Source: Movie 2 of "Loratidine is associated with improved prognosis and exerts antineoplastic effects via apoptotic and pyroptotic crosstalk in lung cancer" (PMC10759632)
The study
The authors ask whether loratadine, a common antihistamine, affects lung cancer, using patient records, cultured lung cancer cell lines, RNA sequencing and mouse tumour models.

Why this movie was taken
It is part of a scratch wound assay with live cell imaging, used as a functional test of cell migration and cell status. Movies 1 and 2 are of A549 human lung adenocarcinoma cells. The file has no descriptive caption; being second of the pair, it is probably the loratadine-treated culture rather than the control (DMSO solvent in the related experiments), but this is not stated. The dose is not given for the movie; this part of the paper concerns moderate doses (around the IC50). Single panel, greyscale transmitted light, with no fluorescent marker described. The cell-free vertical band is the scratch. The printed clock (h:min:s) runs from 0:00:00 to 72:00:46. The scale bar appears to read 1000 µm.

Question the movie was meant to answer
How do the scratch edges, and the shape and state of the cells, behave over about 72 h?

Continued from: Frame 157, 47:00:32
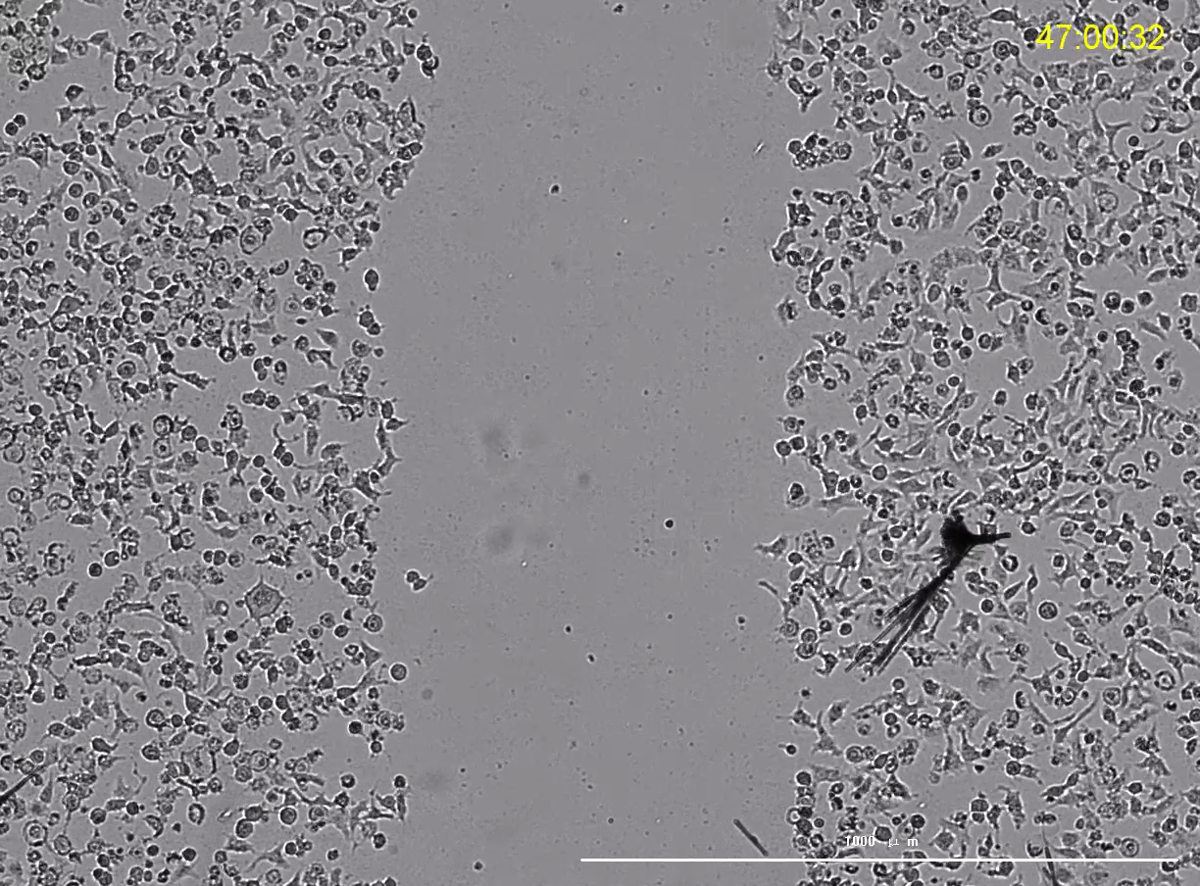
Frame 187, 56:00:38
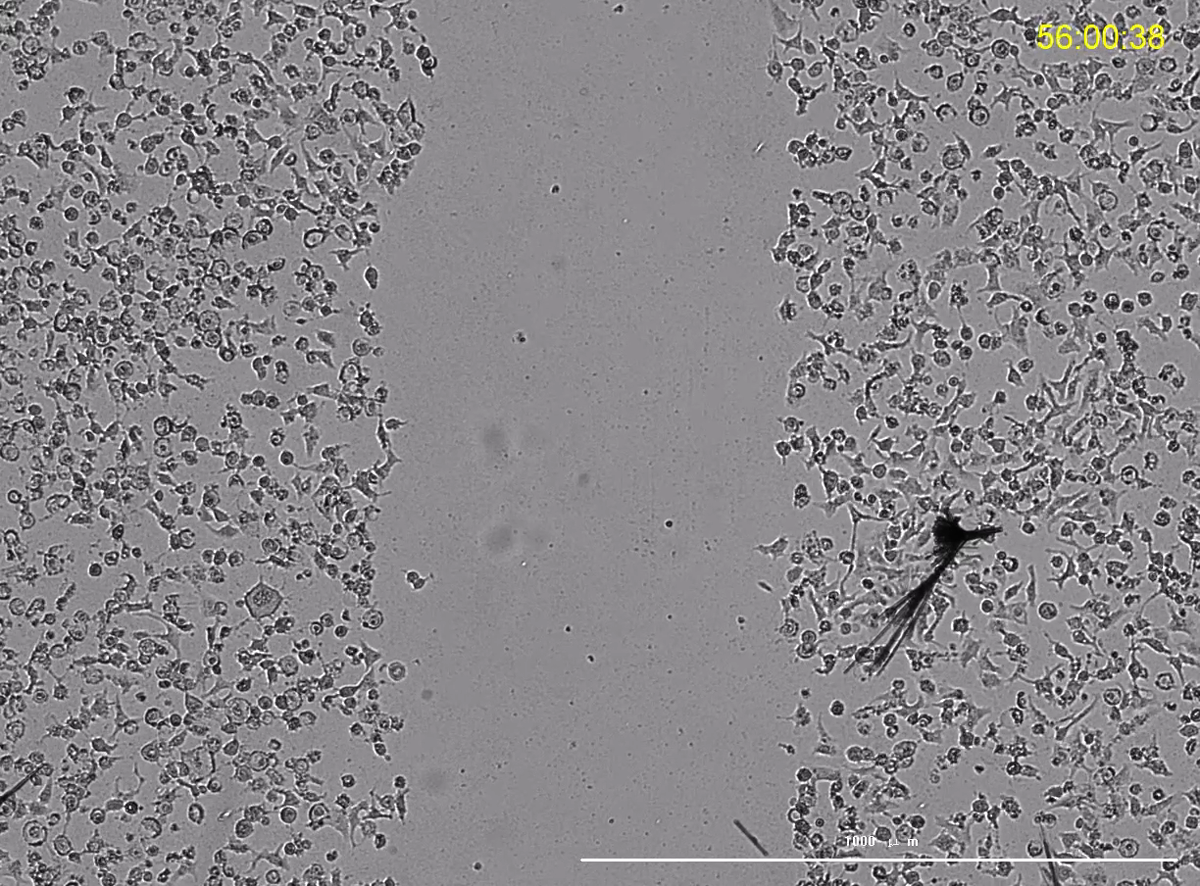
The A549 cells continue to lose spread area by contraction, and migration has not restarted: neither wound margin advances through 56 h. Beyond the needles on the side away from the wound, a star-shaped cell pulls in its arms and becomes round, with short spikes that are probably remnants of its attachments. On the wound side of the crystal, a flat cell still spread at 53 h has rounded up by 54 h. It is left between two thin strands: one runs up about 65 µm to a small triangular cell, the other down a similar distance to neighbouring cells. By 56 h the upper strand is thinner and stretched straight. These fit tethers and retraction fibres held under tension between retracting neighbours better than migration, since no broad front leads them; mitotic rounding of the middle cell remains possible.

The response is still uneven. A nearby spindle lengthens instead of rounding, and the large round cell stays unchanged, so its stable outline alone cannot separate arrest from death.

The contour beneath the needle tips persists and sharpens, so at least one rounded cell body remains there. The crystal body shifts another 10–15 µm toward the wound while its lower needles fan out, consistent with continued growth or cell traction.

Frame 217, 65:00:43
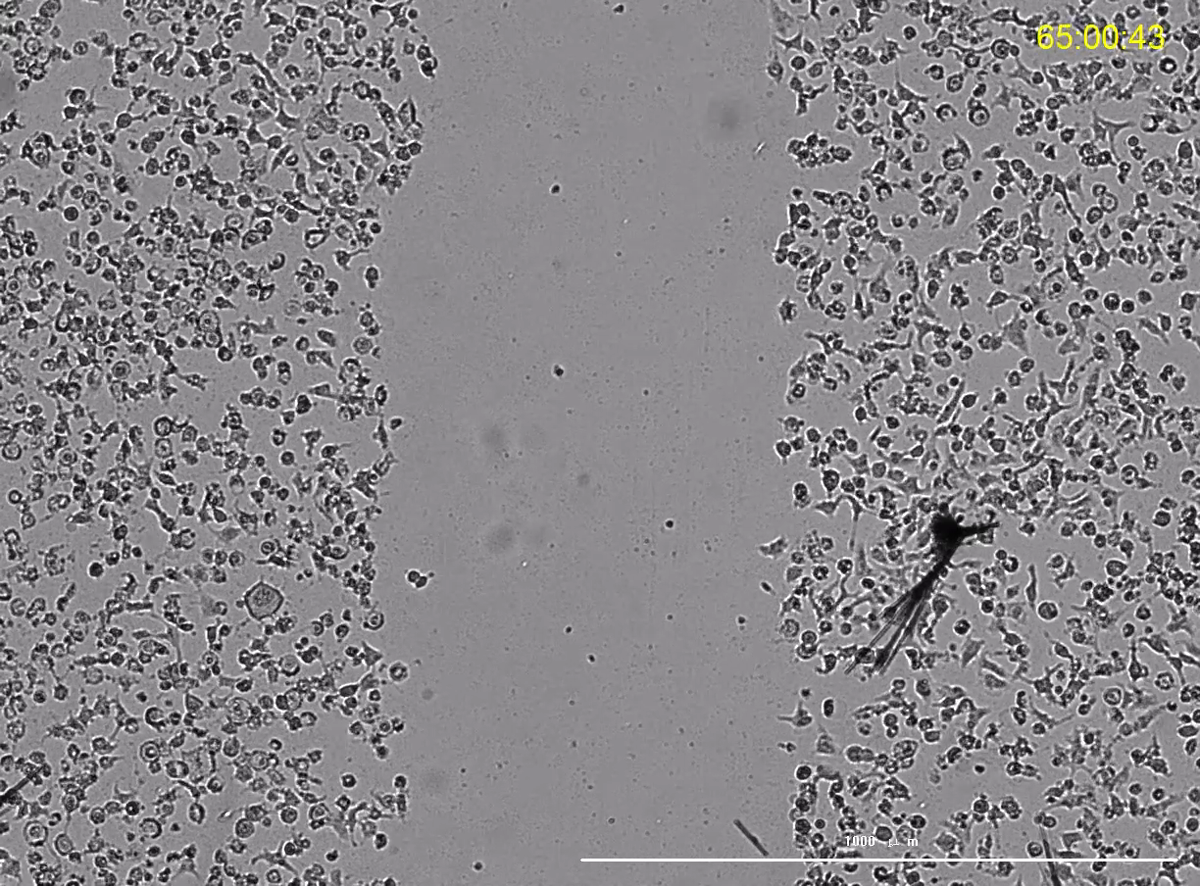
The A549 cells keep losing their remaining anchorage, and neither wound margin advances through 65 h. On the wound side of the crystal, the strand between the triangular cell and the rounded cell below it parts between about 57 and 59 h, leaving a free-ended process on the upper cell, while the rounded cell remains on its lower, branching process. Tension probably exceeded the strength of the strand or of its contact with the rounded cell. The free end then persists rather than being drawn in, so the upper cell has little active retraction left, or the process still sticks to the substrate.

Beyond the needles, the cell that had rounded with spikes becomes smooth, consistent with the final loss of its attachment remnants, and a nearby star-shaped cell also draws in its arms. Across the wound, an unusually large polygonal cell, perhaps polyploid, keeps the same pinned corners throughout, so some adhesions survive for hours with almost no remodelling.

Recovery remains possible for individuals: one round cell near the crystal becomes angular. The crystal is almost stationary, so continued rounding does not depend on its movement, and precipitation may have slowed.

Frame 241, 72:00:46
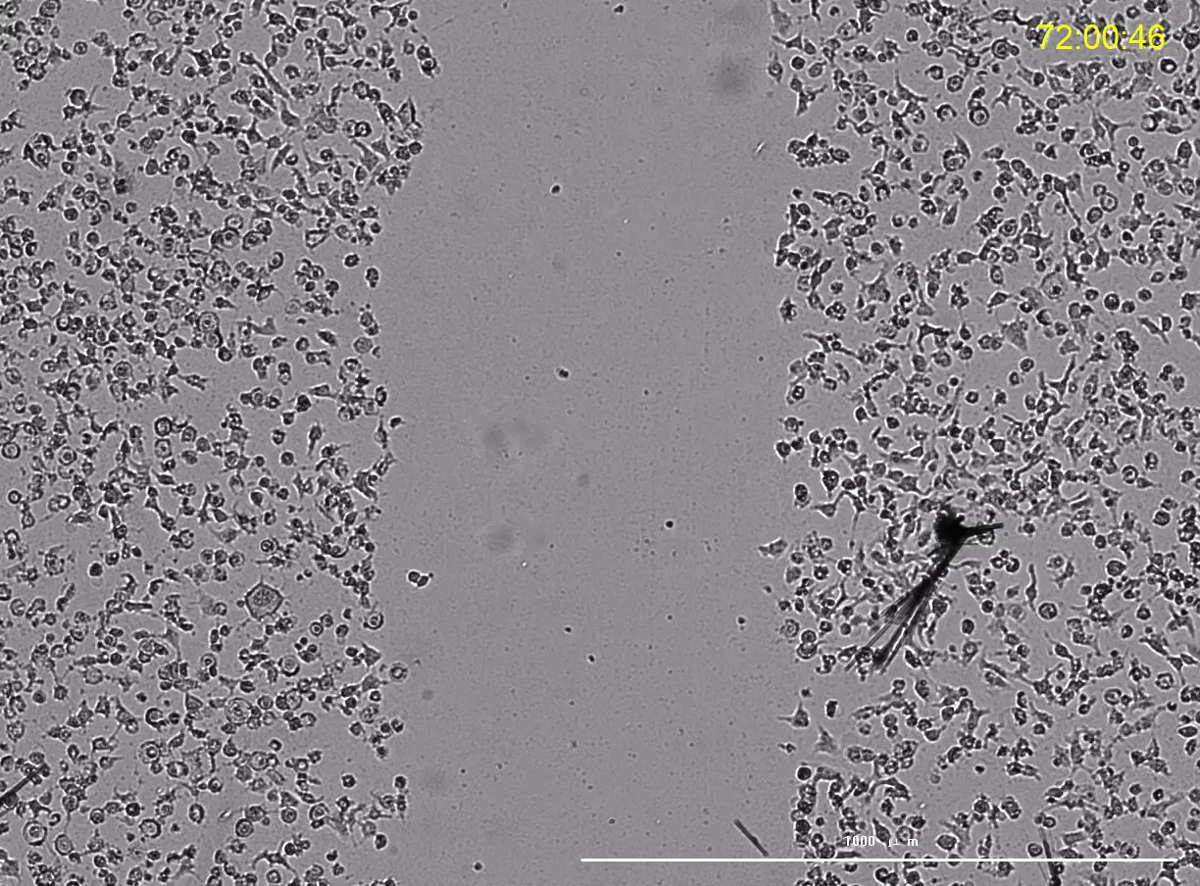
The A549 cells end the 72 h with no collective migration: neither wound margin has advanced, leaving the gap at or slightly above its starting width of about 640 µm, and bare patches persist behind them. The companion A549 movie, probably the control though unlabelled, narrows its gap by roughly 200 µm and fills its patches over the same time. Over this last interval the sheet is mostly static, with a few more cells losing anchorage. Beside the needles, a flat cell next to two touching round bodies pulls up within about an hour, by 67 h, and becomes a third compact body, so this is retraction of a neighbour rather than division. Below it, a triangular cell develops a bright rounded centre at about 68 h but keeps its corners, a change of state without release. A round neighbour becomes smaller and denser, which fits shrinkage toward death.

The long-lived large round cell and a nearby spindle hardly change, so survival and arrest remain unresolved without a viability marker. Across the wound, the very large cell still has the same corners.

The crystal barely moves. Overall, failed protrusion, weakening adhesion and insufficient net proliferation probably combine to keep the wound open; attributing this to loratadine requires knowing which movie received the drug.

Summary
A scratched epithelial sheet normally closes by polarised actin protrusion, new integrin adhesions, rear contraction and division. These A549 cells contract and reshape without turning that into advance: the gap stays near 640 µm from 0 to 12 h and is, if anything, slightly wider by 72 h as edge cells pull in. In the companion A549 movie the gap narrows by roughly 200 µm and the bare patches fill. From about 2 to 8 h, many spindles become rounded or blunt, with conspicuous nuclei and granular, vacuole-like cytoplasm, suggesting early stress. Between 12 and 23 h, some cells become angular or star-shaped, consistent with myosin tension on a few adhesions, so those cells are probably alive. From about 26 h, spread area is lost unevenly: neighbours retract, arms draw in, and at least two cells round up and then appear to fragment, by 26 and 35 h. A flat cell rounds at 53–54 h between two thin strands, and one strand parts at 57–59 h. By 72 h, compact round cells are common and bare patches persist, yet most cells remain attached. Protrusion failure therefore precedes the later loss of adhesion, while net growth is probably too low to fill space.

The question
The scratch edges do not close, and cell state deteriorates from spread polygons and spindles to granular, blunt or rounded, then angular, then increasingly retracted and round. The movie answers this descriptive question clearly for edges and shape: compare 0, 17, 29, 56 and 72 h. It answers cell state only partly. Continued reshaping implies some living cells and fragmentation implies some death, but stable round cells could be arrested, stressed or dead without a viability marker. The companion movie closes partly under the same imaging, so the stall is not simply how A549 cells behave in this assay. It still does not prove that loratadine is the cause, because neither movie states its treatment or dose and each shows a single field.

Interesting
1. A needle-bearing body grows a second long arm from about 5 h and fans out by 14–17 h, while an opaque body in the opposite sheet shrinks almost to nothing over the same 17 h. The companion movie shows neither. They are probably crystals, plausibly drug, with material passing from one solid to another; precipitation could lower the dissolved dose and dissolution could replenish it. Their identity is a guess, and the shrinking body lies at the edge of view. Raman spectroscopy, cell-free medium with drug or solvent, and drug measurement in filtered medium would test this.

2. Granular, vacuole-like change appears within hours, well before most retraction, and is not prominent in the companion movie. Antihistamines of loratadine's class accumulate rapidly in lysosomes and raise their pH (PMC9989825), so lysosomal stress may come first. I am moderately sure of the shape change but unsure of the mechanism. LAMP1 or LysoTracker imaging, bafilomycin, and propidium iodide with annexin V could separate vacuolation from swelling before lysis.

3. A large round cell near the crystal barely changes from about 4 h to 72 h, and a very large cell across the wound, broadly spread at first, holds the same five-cornered outline from about 29 h. Arrest, polyploidy or death without detachment could explain them. Persistence is fairly certain; fate is not. FUCCI, DNA content and caspase reporters would distinguish these.

